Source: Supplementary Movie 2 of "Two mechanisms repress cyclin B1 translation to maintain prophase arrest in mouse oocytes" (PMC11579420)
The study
The authors use Trim-Away, in which an antibody and Trim21 mRNA are injected to destroy a target protein within hours, to remove RNA-binding proteins from mouse oocytes late in their growth, and examine mRNA translation and meiosis.

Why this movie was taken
It follows meiotic maturation in live oocytes under three treatments, side by side. Left: control IgG. Middle: antibodies against the poly(A)-binding proteins PABPC1L and PABPC4. Right: the same two antibodies plus one against DDX6, used to remove DDX6 and its partner LSM14B; this second depletion was done after the first, just before meiosis resumed. Green: microtubules (mClover3-MAP4-MTBD). Magenta: chromosomes (H2B-mRFP). Confocal imaging; the printed clock gives hours after nuclear envelope breakdown, from 0.0 to 22.0 h, in 45 frames, so about 0.5 h apart. Scale bar 10 µm.

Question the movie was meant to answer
How do the microtubules and chromosomes behave over time during maturation in each of the three treatments, and do the treatments differ?

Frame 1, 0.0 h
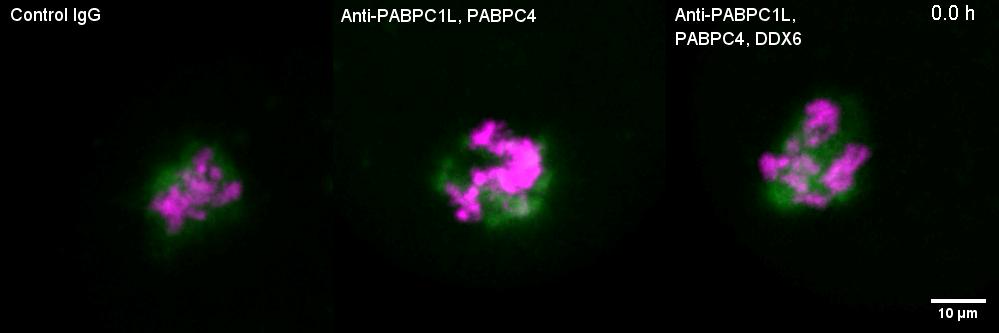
These are three fully grown mouse oocytes that have just left prophase arrest. Such oocytes are transcriptionally silent, so meiosis runs on stored maternal mRNAs. Poly(A)-binding proteins such as PABPC1L and PABPC4 bind the tails of these mRNAs and generally support their stability and translation, while DDX6 and LSM14B are generally linked to repression and storage. Normally, acentrosomal microtubule-organizing centres and chromatin build a microtubule ball that becomes a bipolar spindle over several hours. The spindle then moves to the cortex, homologues separate at about 8 to 12 h, a polar body forms, and the egg arrests in metaphase II. The experiment asks whether this programme survives loss of the poly(A)-binding proteins, and whether also removing DDX6 changes the outcome.

At nuclear envelope breakdown, all three oocytes have condensed chromosomes, marked by H2B, in irregular clumps that are not yet aligned. MAP4-MTBD shows only a weak, diffuse cloud of microtubules around and between them, with no poles, so spindle assembly is just starting. All three treatments therefore permit meiotic resumption. The chromosomes are most compact in the control, arc-shaped after PABPC1L/PABPC4 depletion and split into separate clusters in the triple-antibody oocyte, but with one cell each this may only reflect nuclear geometry, orientation or slight differences in timing.

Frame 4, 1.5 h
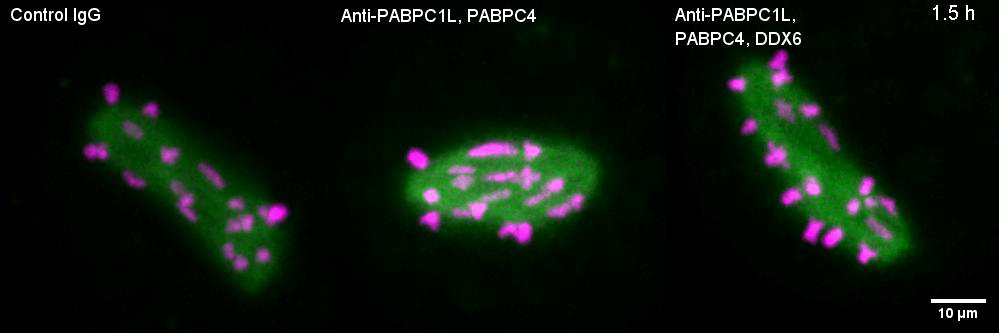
All three oocytes have turned a faint microtubule cloud into a dense, elongated spindle within 1.5 h, so early assembly does not visibly fail without PABPC1L/PABPC4 or with DDX6 also targeted. Most of this happened in the first hour, which corrects my "several hours": elongation, at least, is much faster here. Known drivers are Ran-GTP around the chromatin and outward microtubule sliding by kinesin-5; these probably run on protein made before arrest ended.

The chromatin clumps have resolved into separate bivalents, many at the spindle surface and spread along its length, as in prometaphase. No metaphase plate exists yet. Some bivalents are stretched along the spindle axis, suggesting that microtubules are pulling on them.

The control and triple-antibody spindles are long rods, roughly 45 µm, with broad ends. The PABPC1L/PABPC4-depleted spindle is a shorter, fuller barrel, about 35 µm, with more stretched bivalents. This could be a treatment effect, but tilt or cell-to-cell variation could also explain it.

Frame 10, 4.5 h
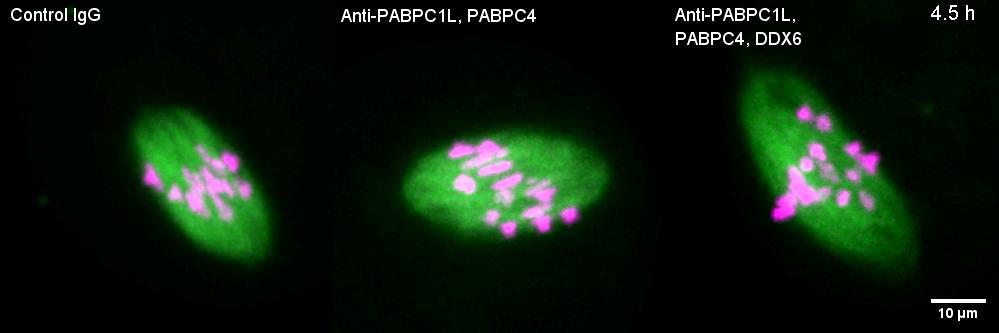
All three oocytes are now congressing their bivalents, moving them from the spindle surface and ends toward the equator. The control goes furthest: its H2B-marked bivalents sit in two groups, one per spindle half, at 2.5 h, merge across the middle within about an hour, and form a compact but still uneven band by 4.5 h. Chromokinesins, CENP-E and developing kinetochore attachments probably drive this.

The control spindle also shortens from about 45 to 35 µm and its MAP4-MTBD signal brightens, suggesting denser microtubule packing, although rising reporter expression could contribute. The PABPC1L/PABPC4-depleted spindle stays near 35–40 µm, so its earlier shortness no longer looks like a defect. Its bivalents reach the middle but remain in a broad, slanted band, several stretched along the spindle axis.

The triple-antibody spindle widens but stays about 45–50 µm long, with bivalents near its ends until 4.0 h and a loose cluster by 4.5 h. Congression thus works in both depletions but is less complete; with one cell each, this may be only delay or variation.

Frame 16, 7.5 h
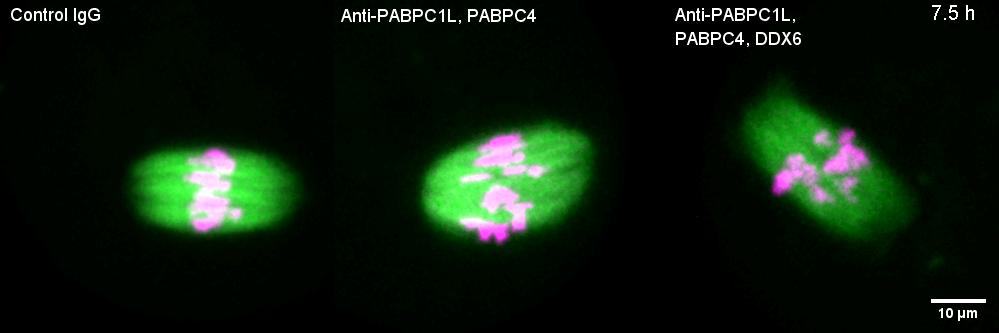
All three oocytes are moving from prometaphase toward metaphase I, and none has separated its homologues. The control turns its loose band into a tight plate mainly between 6.5 and 7.5 h. Its spindle, now about 30 µm long, shows distinct MAP4-MTBD bundles running toward the plate, suggesting that kinetochore fibres are maturing. In mouse oocytes, stable attachments typically build up slowly as CDK1 activity rises, partly through cyclin B translation.

The PABPC1L/PABPC4-depleted oocyte gathers its bivalents into a slanted band by 5.0 h, but several remain stretched or off the plate at 7.5 h, so alignment lags.

The triple-antibody oocyte forms a recognisable equatorial band by 6.0 h and again at 7.0 h. Its spindle reorients repeatedly, so the apparent scatter between and after these times is probably partly a tilted plate, and the earlier loose cluster may have been too. Its spindle remains longer when seen side-on, about 35–40 µm, with dimmer, less bundled microtubules. The reporter is about as bright in its cytoplasm as in the control's, and its spindle was the brighter of the two at 1.5 h, so weak expression is an unlikely cause. Its microtubules probably gained less density during prometaphase.

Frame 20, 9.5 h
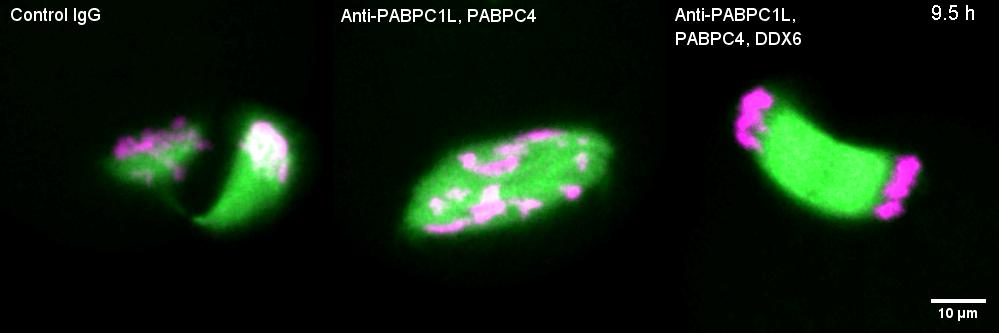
The control oocyte completes anaphase I and proceeds into cytokinesis. Its aligned homologues separate to opposite spindle ends between 7.5 and 8.0 h, presumably because APC/C activation frees separase to cleave arm cohesin. The central spindle then bends and is pinched to a thin bridge by 9.5 h, probably by a contractile ring forming the first polar body.

The triple-antibody oocyte keeps a loose band until 9.0 h, then by 9.5 h has two compact H2B groups joined by a curved microtubule array. With no visible laggards, its bivalents were probably better attached than their scatter suggested. Its MAP4-MTBD signal brightens abruptly at anaphase, as the control's did more mildly, while the cytoplasmic signal stays level. This may reflect denser microtubules or stronger reporter binding as CDK1 falls.

The PABPC1L/PABPC4-depleted oocyte shows no clean separation. Its chromosomes spread along a longer, narrower spindle at 9.5 h: either disorderly anaphase onset or lost alignment. Removing DDX6 may partly offset PABP loss, perhaps by releasing repressed mRNAs, or it may speed meiosis I by itself; this is one cell each.

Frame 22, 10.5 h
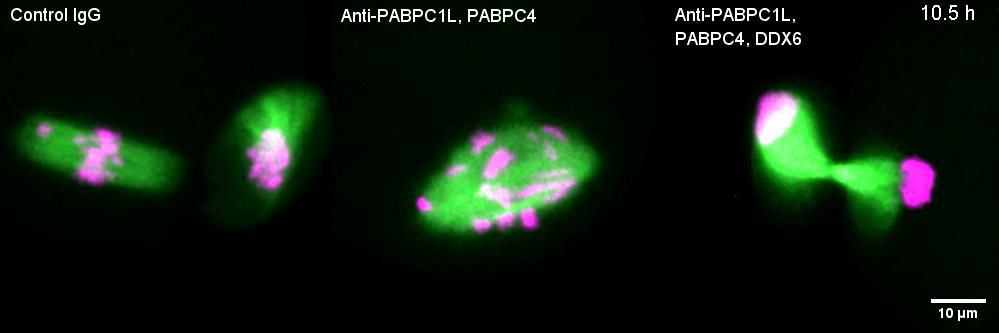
The control oocyte goes straight from cytokinesis into meiosis II. By 10.0 h the thin bridge is no longer visible, and the egg's retained chromosomes sit across a new bipolar spindle about 30 µm long, with one still off the plate at 10.5 h. Rebuilding within about 2 h of anaphase, with chromosomes never merging into a smooth mass, fits rapid CDK1 reactivation, which is thought to need newly made cyclin B. The other set clumps amid splayed, fading microtubules in a small rounded compartment, the polar body.

The triple-antibody oocyte reaches cytokinesis within an hour of its own anaphase, as the control did: its central spindle narrows to a waist by 10.0 h, presumably squeezed by the contractile ring. One chromosome set lies in the large egg cytoplasm and the other in a small extruded compartment, so division is asymmetric. The bridge persists at 10.5 h while both sets compact, so abscission looks incomplete.

The PABPC1L/PABPC4-depleted oocyte remains unsegregated, with stretched bivalents and one chromosome at a pole. With no two poleward groups forming, lost or failed alignment now seems likelier than anaphase onset; unstable attachments may be keeping the spindle checkpoint active.

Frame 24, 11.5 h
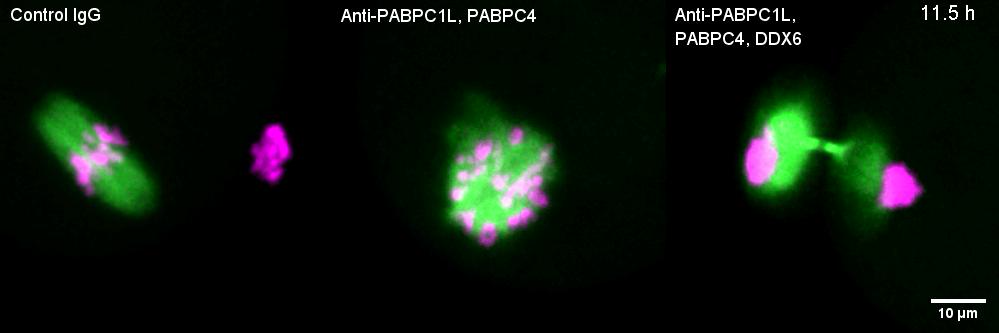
The control oocyte holds its meiosis II spindle while its polar body breaks down. The stray chromosome joins the plate by 11.0 h and the spindle stays about 30 µm long, although the plate is still ragged. Between 10.5 and 11.0 h the polar body loses all MAP4-MTBD signal, including the diffuse signal that filled its cytoplasm, while clumped chromatin remains. Orderly spindle disassembly should leave free reporter behind, so the polar body probably lysed.

The triple-antibody oocyte is in late cytokinesis. Its bridge thins to a strand with a dim central gap, probably a midbody whose dense overlap excludes the reporter. Microtubules fade on the egg side, which is continuous with the large cytoplasm, and persist as a dense mass in the polar body. Two hours after anaphase was first seen, when the control already had a bipolar spindle, the egg's chromosomes are still a smooth clump with few microtubules. CDK1 reactivation may be slow or weak, perhaps because too little cyclin B is made.

The PABPC1L/PABPC4-depleted oocyte still has not segregated. By 11.5 h its spindle looks rounded, roughly 20–25 µm across, with bivalents scattered, many around the edge; this could be collapse or an end-on view.

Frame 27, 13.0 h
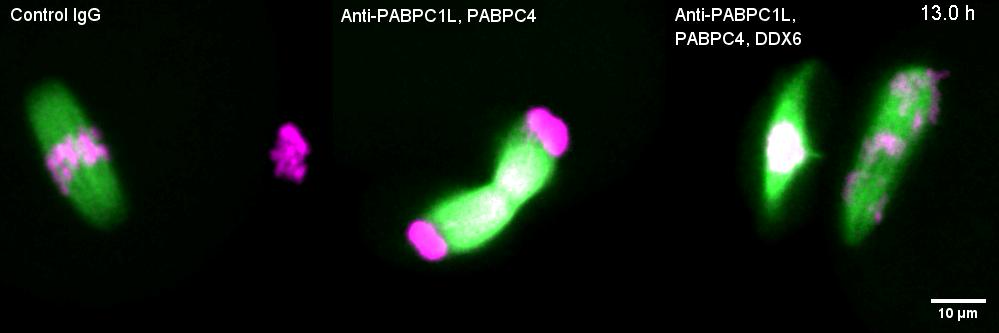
The PABPC1L/PABPC4-depleted oocyte finally separates its chromosomes, about 5 h after the control. At 12.5 h they are still stretched along the spindle, but by 13.0 h they form two compact H2B masses about 30 µm apart, with no visible laggards. A bent, dense central spindle is narrowing between them, so cytokinesis is probably starting. APC/C activation is therefore delayed, not blocked, and the rounded spindle at 11.5 h was probably an end-on view, not collapse.

The triple-antibody egg enters meiosis II. Its chromosomes begin to individualise by 12.0 h and a short spindle forms by 12.5 h, then doubles to about 35 µm, with chromosomes still scattered. This takes about 3 h from anaphase versus 2 h in the control, suggesting slower CDK1 reactivation. The bridge breaks, and the polar body keeps a smooth ball of chromatin within a tapered microtubule array, more than 3 h after anaphase. It therefore stays intact longer than the control's, which lost its reporter by 11.0 h.

The control holds its metaphase II spindle, consistent with arrest.

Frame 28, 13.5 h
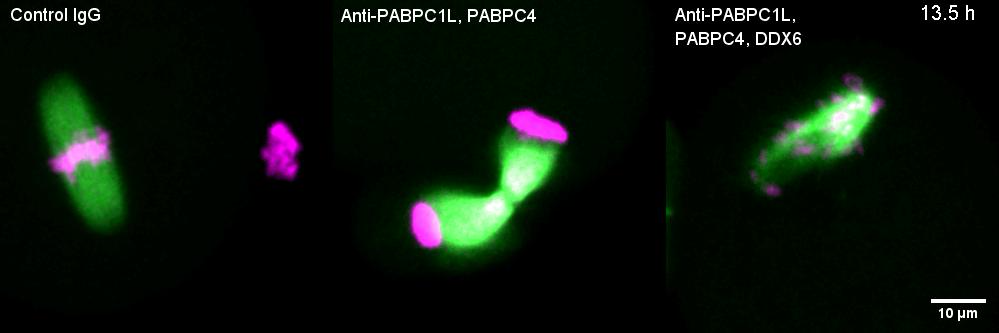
The PABPC1L/PABPC4-depleted oocyte is now clearly in cytokinesis. Its central spindle is pinched from a shallow waist to a narrow neck, presumably by a contractile ring, while the two H2B masses stay just under 30 µm apart as compact plates. One mass lies in the large egg cytoplasm and the other in a small bud, the polar body. The late anaphase is therefore followed by furrowing at a fairly normal pace, within about an hour.

The triple-antibody egg shows a single, lopsided microtubule array, densest at one end, with individual chromosomes scattered along its surface and beyond its ends. The array lies inside the large egg cytoplasm and the polar body has slipped to the edge of the view, so this is the same meiosis II spindle seen half an hour earlier. It looks shorter, about 25 µm instead of 35 µm, probably because it has tilted. No metaphase II plate exists, so attachments or pole organisation are probably poor.

The control's chromosomes tighten into a narrower plate on an unchanged spindle, consistent with stable metaphase II.

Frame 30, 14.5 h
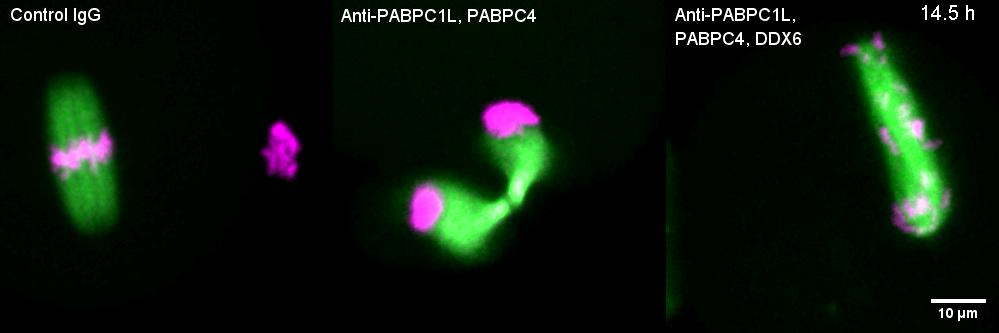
The PABPC1L/PABPC4-depleted oocyte moves into late cytokinesis. By 14.5 h its central spindle has been squeezed to a thin strand with a dim gap at the middle, probably a forming midbody. The two H2B masses draw closer, from about 27 to 22 µm, as the spindle bends, and they round up from flat plates. Neither has individualised, so meiosis II has not visibly begun about 1.5 h after segregation was first seen.

The triple-antibody egg's lopsided array becomes a rod with more even microtubules. It appears to grow from about 27 to 37 µm, but it already measured about 35 µm at 13.0 h, so most of this is probably the rod tilting back into view. It swings widely between frames while the polar body stays on the same side of the egg, so it is probably not held firmly at the cortex. Its chromosomes remain strung along it and crowd one end, about 5 h after anaphase, so congression is failing. Weak kinetochore attachment or poor chromokinesin activity could explain this.

The control keeps its metaphase II plate, with the bundles leading to it visible, consistent with stable attachments.

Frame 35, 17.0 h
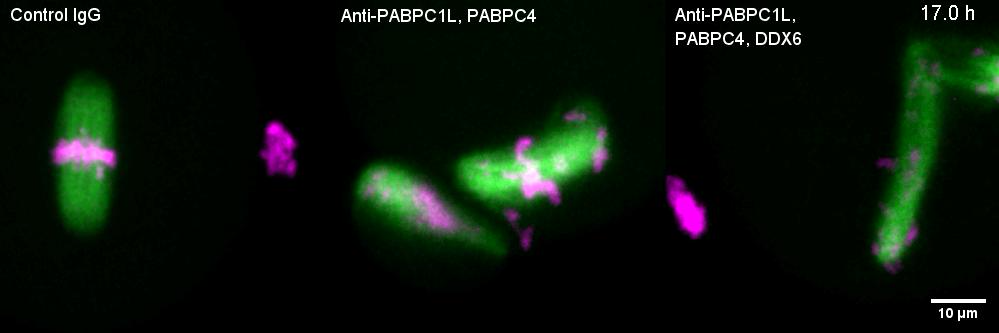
The PABPC1L/PABPC4-depleted oocyte completes cytokinesis and enters meiosis II. Its bridge thins to a faint strand by 15.5 h and is essentially gone by 16.0 h. The egg's H2B mass loosens at 15.0 h, a short, dense microtubule array carries some individual chromosomes by 15.5 h, and by 16.0 h a longer spindle carries separate ones. This takes about 2.5–3 h from anaphase, close to the triple-antibody oocyte and slower than the control, again suggesting weak CDK1 reactivation. By 17.0 h some chromosomes gather mid-spindle, but others sit at one end or off the spindle, so capture is poor. The polar body keeps a tapered microtubule array around its dimming chromatin.

The triple-antibody spindle lengthens, bends and by 17.0 h is sharply kinked, about 50 µm along its path with one end at the edge of view, and its chromosomes are still scattered. Excess outward sliding or an extra pole could explain this. Its polar body returns to view at 15.0 h with diffuse reporter and no microtubule bundles. By 15.5 h the chromatin at the edge of view lacks reporter, as it does when the whole clump is seen from 16.0 h, so this polar body has probably lysed as the control's did.

The control holds metaphase II.

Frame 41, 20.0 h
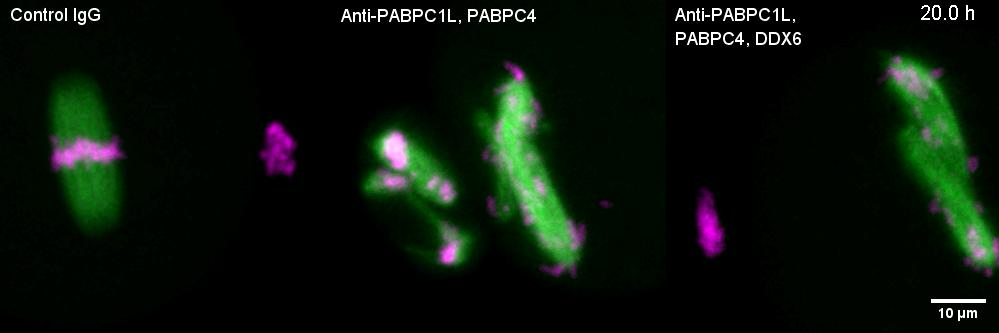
Both depleted oocytes remain in M phase but fail to organise metaphase II. The PABPC1L/PABPC4-depleted egg does not turn its partial mid-spindle gathering into a plate: its spindle looks short and round at 17.5 h, probably tilted, and by 18.0 h chromosomes are spread over most of its length. It then broadens into a wedge with extra corners by 19.0 h, and by 20.0 h it is a rod of nearly 40 µm with chromosomes strewn along its sides and ends. Weak pole focusing and unstable kinetochore attachments probably underlie this.

Its polar body also stays active: from 17.5 h the chromatin resolves into several bright clumps, each with its own microtubule bundles. It is about the same size as the control's, which lost its reporter within about 3 h of anaphase. CDK1 activity may persist there, and the dimming I noted at 17.0 h was probably focus.

The triple-antibody spindle stretches to about 60 µm by 18.0 h, then shows a wedge with a side arm at 18.5 h and two arms at 19.0 h. This favours extra poles, although rotation contributes. Targeting DDX6 as well therefore gives no visible rescue of meiosis II here, despite earlier anaphase I. The control plate holds.

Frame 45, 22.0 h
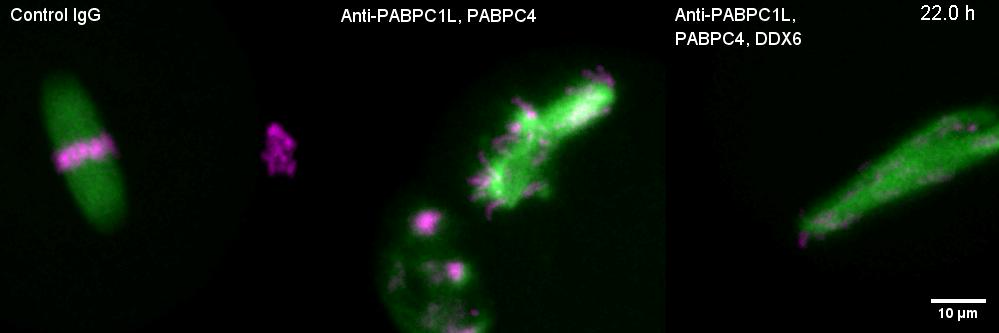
Neither depleted egg organises metaphase II before the movie ends. The PABPC1L/PABPC4-depleted egg keeps remodelling its spindle: it narrows at mid-length beside a lateral bulge at 20.5 h, carries chromosomes on a separate side arm at 21.5 h, and ends with one narrow, dense end and one broad, multi-cornered end. Individual chromosomes still protrude all around it, and a small H2B-positive body lies far from it in the egg cytoplasm from 20.5 to 21.5 h, probably a chromosome it never captured. CDK1 activity probably persists while pole focusing and kinetochore attachment fail.

Its polar body is now shutting down: the dense MAP4-MTBD bundles thin from 20.5 h and by 22.0 h leave mostly diffuse signal around clumped chromatin. Because the reporter stays inside, this looks like microtubule loss in a still intact polar body.

The triple-antibody spindle shows a side arm from 20.5 to 21.5 h, supporting extra poles, then appears as a tapered rod at least 40 µm long, partly out of view, with chromosomes scattered along it.

The control holds its tight plate. In these single cells, targeting DDX6 goes with earlier anaphase I, but not with a working meiosis II spindle.

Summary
A mouse oocyte completes meiosis on stored maternal mRNAs, so timed translation must supply regulators such as cyclin B while microtubules and chromosomes build two successive spindles. All three oocytes resumed meiosis and assembled an elongated spindle by 1.5 h, so this step tolerated both depletions.

The control aligned its bivalents by 7.5 h, separated homologues at 7.5–8.0 h, rebuilt a bipolar spindle by 10.0 h and held a metaphase II plate to 22.0 h. The PABPC1L/PABPC4-depleted oocyte kept stretched, misaligned bivalents and segregated only at 12.5–13.0 h. The triple-antibody oocyte segregated at 9.0–9.5 h from a loose band.

In both depleted eggs the chromosomes then merged into a smooth clump, and a new spindle took about 2.5–3 h from anaphase, against about 2 h in the control. Neither formed a metaphase II plate: their chromosomes stayed scattered on long, bent or branched spindles. Too little newly made protein is a plausible cause, since mice lacking PABPC1L poorly activate translation of cyclin B1 and Mos mRNAs [PMC10245037], but neither translation nor CDK1 was measured here.

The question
The treatments differ, and the movie answers the descriptive question well for these cells. Spindle assembly is similar at 1.5 h. At 7.5 h the control has a plate, while both depleted oocytes are less ordered. By 11.5 h the control is in meiosis II, the triple-antibody oocyte in cytokinesis and the PABPC1L/PABPC4-depleted oocyte unsegregated; it divides at 13.0–14.5 h. At 22.0 h only the control has a metaphase II plate.

Whether targeting DDX6 rescues PABP loss is answered only partly: anaphase I came about 3.5 h earlier, but meiosis II still failed. In the paper's Supplementary Movie 1, an oocyte given DDX6 antibody alone segregated by 6.5 h, against 8.0 h in its own control, and formed a metaphase II plate. DDX6 loss may therefore advance anaphase by itself rather than restore what PABP loss removed, and the meiosis II failure probably comes from PABP loss or from the combination. One cell per treatment and spindle tilt limit the comparison.

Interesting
First, both depleted oocytes completed anaphase I without visible laggards, then paused with clumped chromatin and failed to align chromosomes in meiosis II. Low CDK1 between the divisions would fit: oocytes lacking LSM14B drop into interphase after the first polar body because CDK1 activity stays low [PMC10425512]. Early loss of sister cohesion is another possibility. The failure is clear; its cause is a guess. A CDK1 sensor and added cyclin B mRNA would test the first idea, chromosome spreads with centromere staining the second.

Second, the meiosis II spindles became very long, about 60 µm in the triple-antibody oocyte, with side arms. Sliding may be unbalanced or pole focusing weak; low Mos is a candidate, because blocking Mos–MAPK disturbs meiotic spindle shape in several species [PMC12542822]. I am fairly confident of the shape, less of extra poles because the spindles rotate. Staining pole proteins in 3D and adding Mos mRNA would help.

Third, the polar bodies lasted for different times. The control's lost all reporter, including the cytoplasmic pool, by 11.0 h and the triple-antibody oocyte's by about 15.5 h, probably by lysis; the PABPC1L/PABPC4-depleted oocyte's stayed intact, with microtubule bundles for hours. Polar body size was similar where it could be measured. The timing also varies in Supplementary Movie 1 (11.0 h in the control, 13.5 h with DDX6 antibody), so a treatment effect is uncertain; a membrane-integrity dye and more cells would settle it.

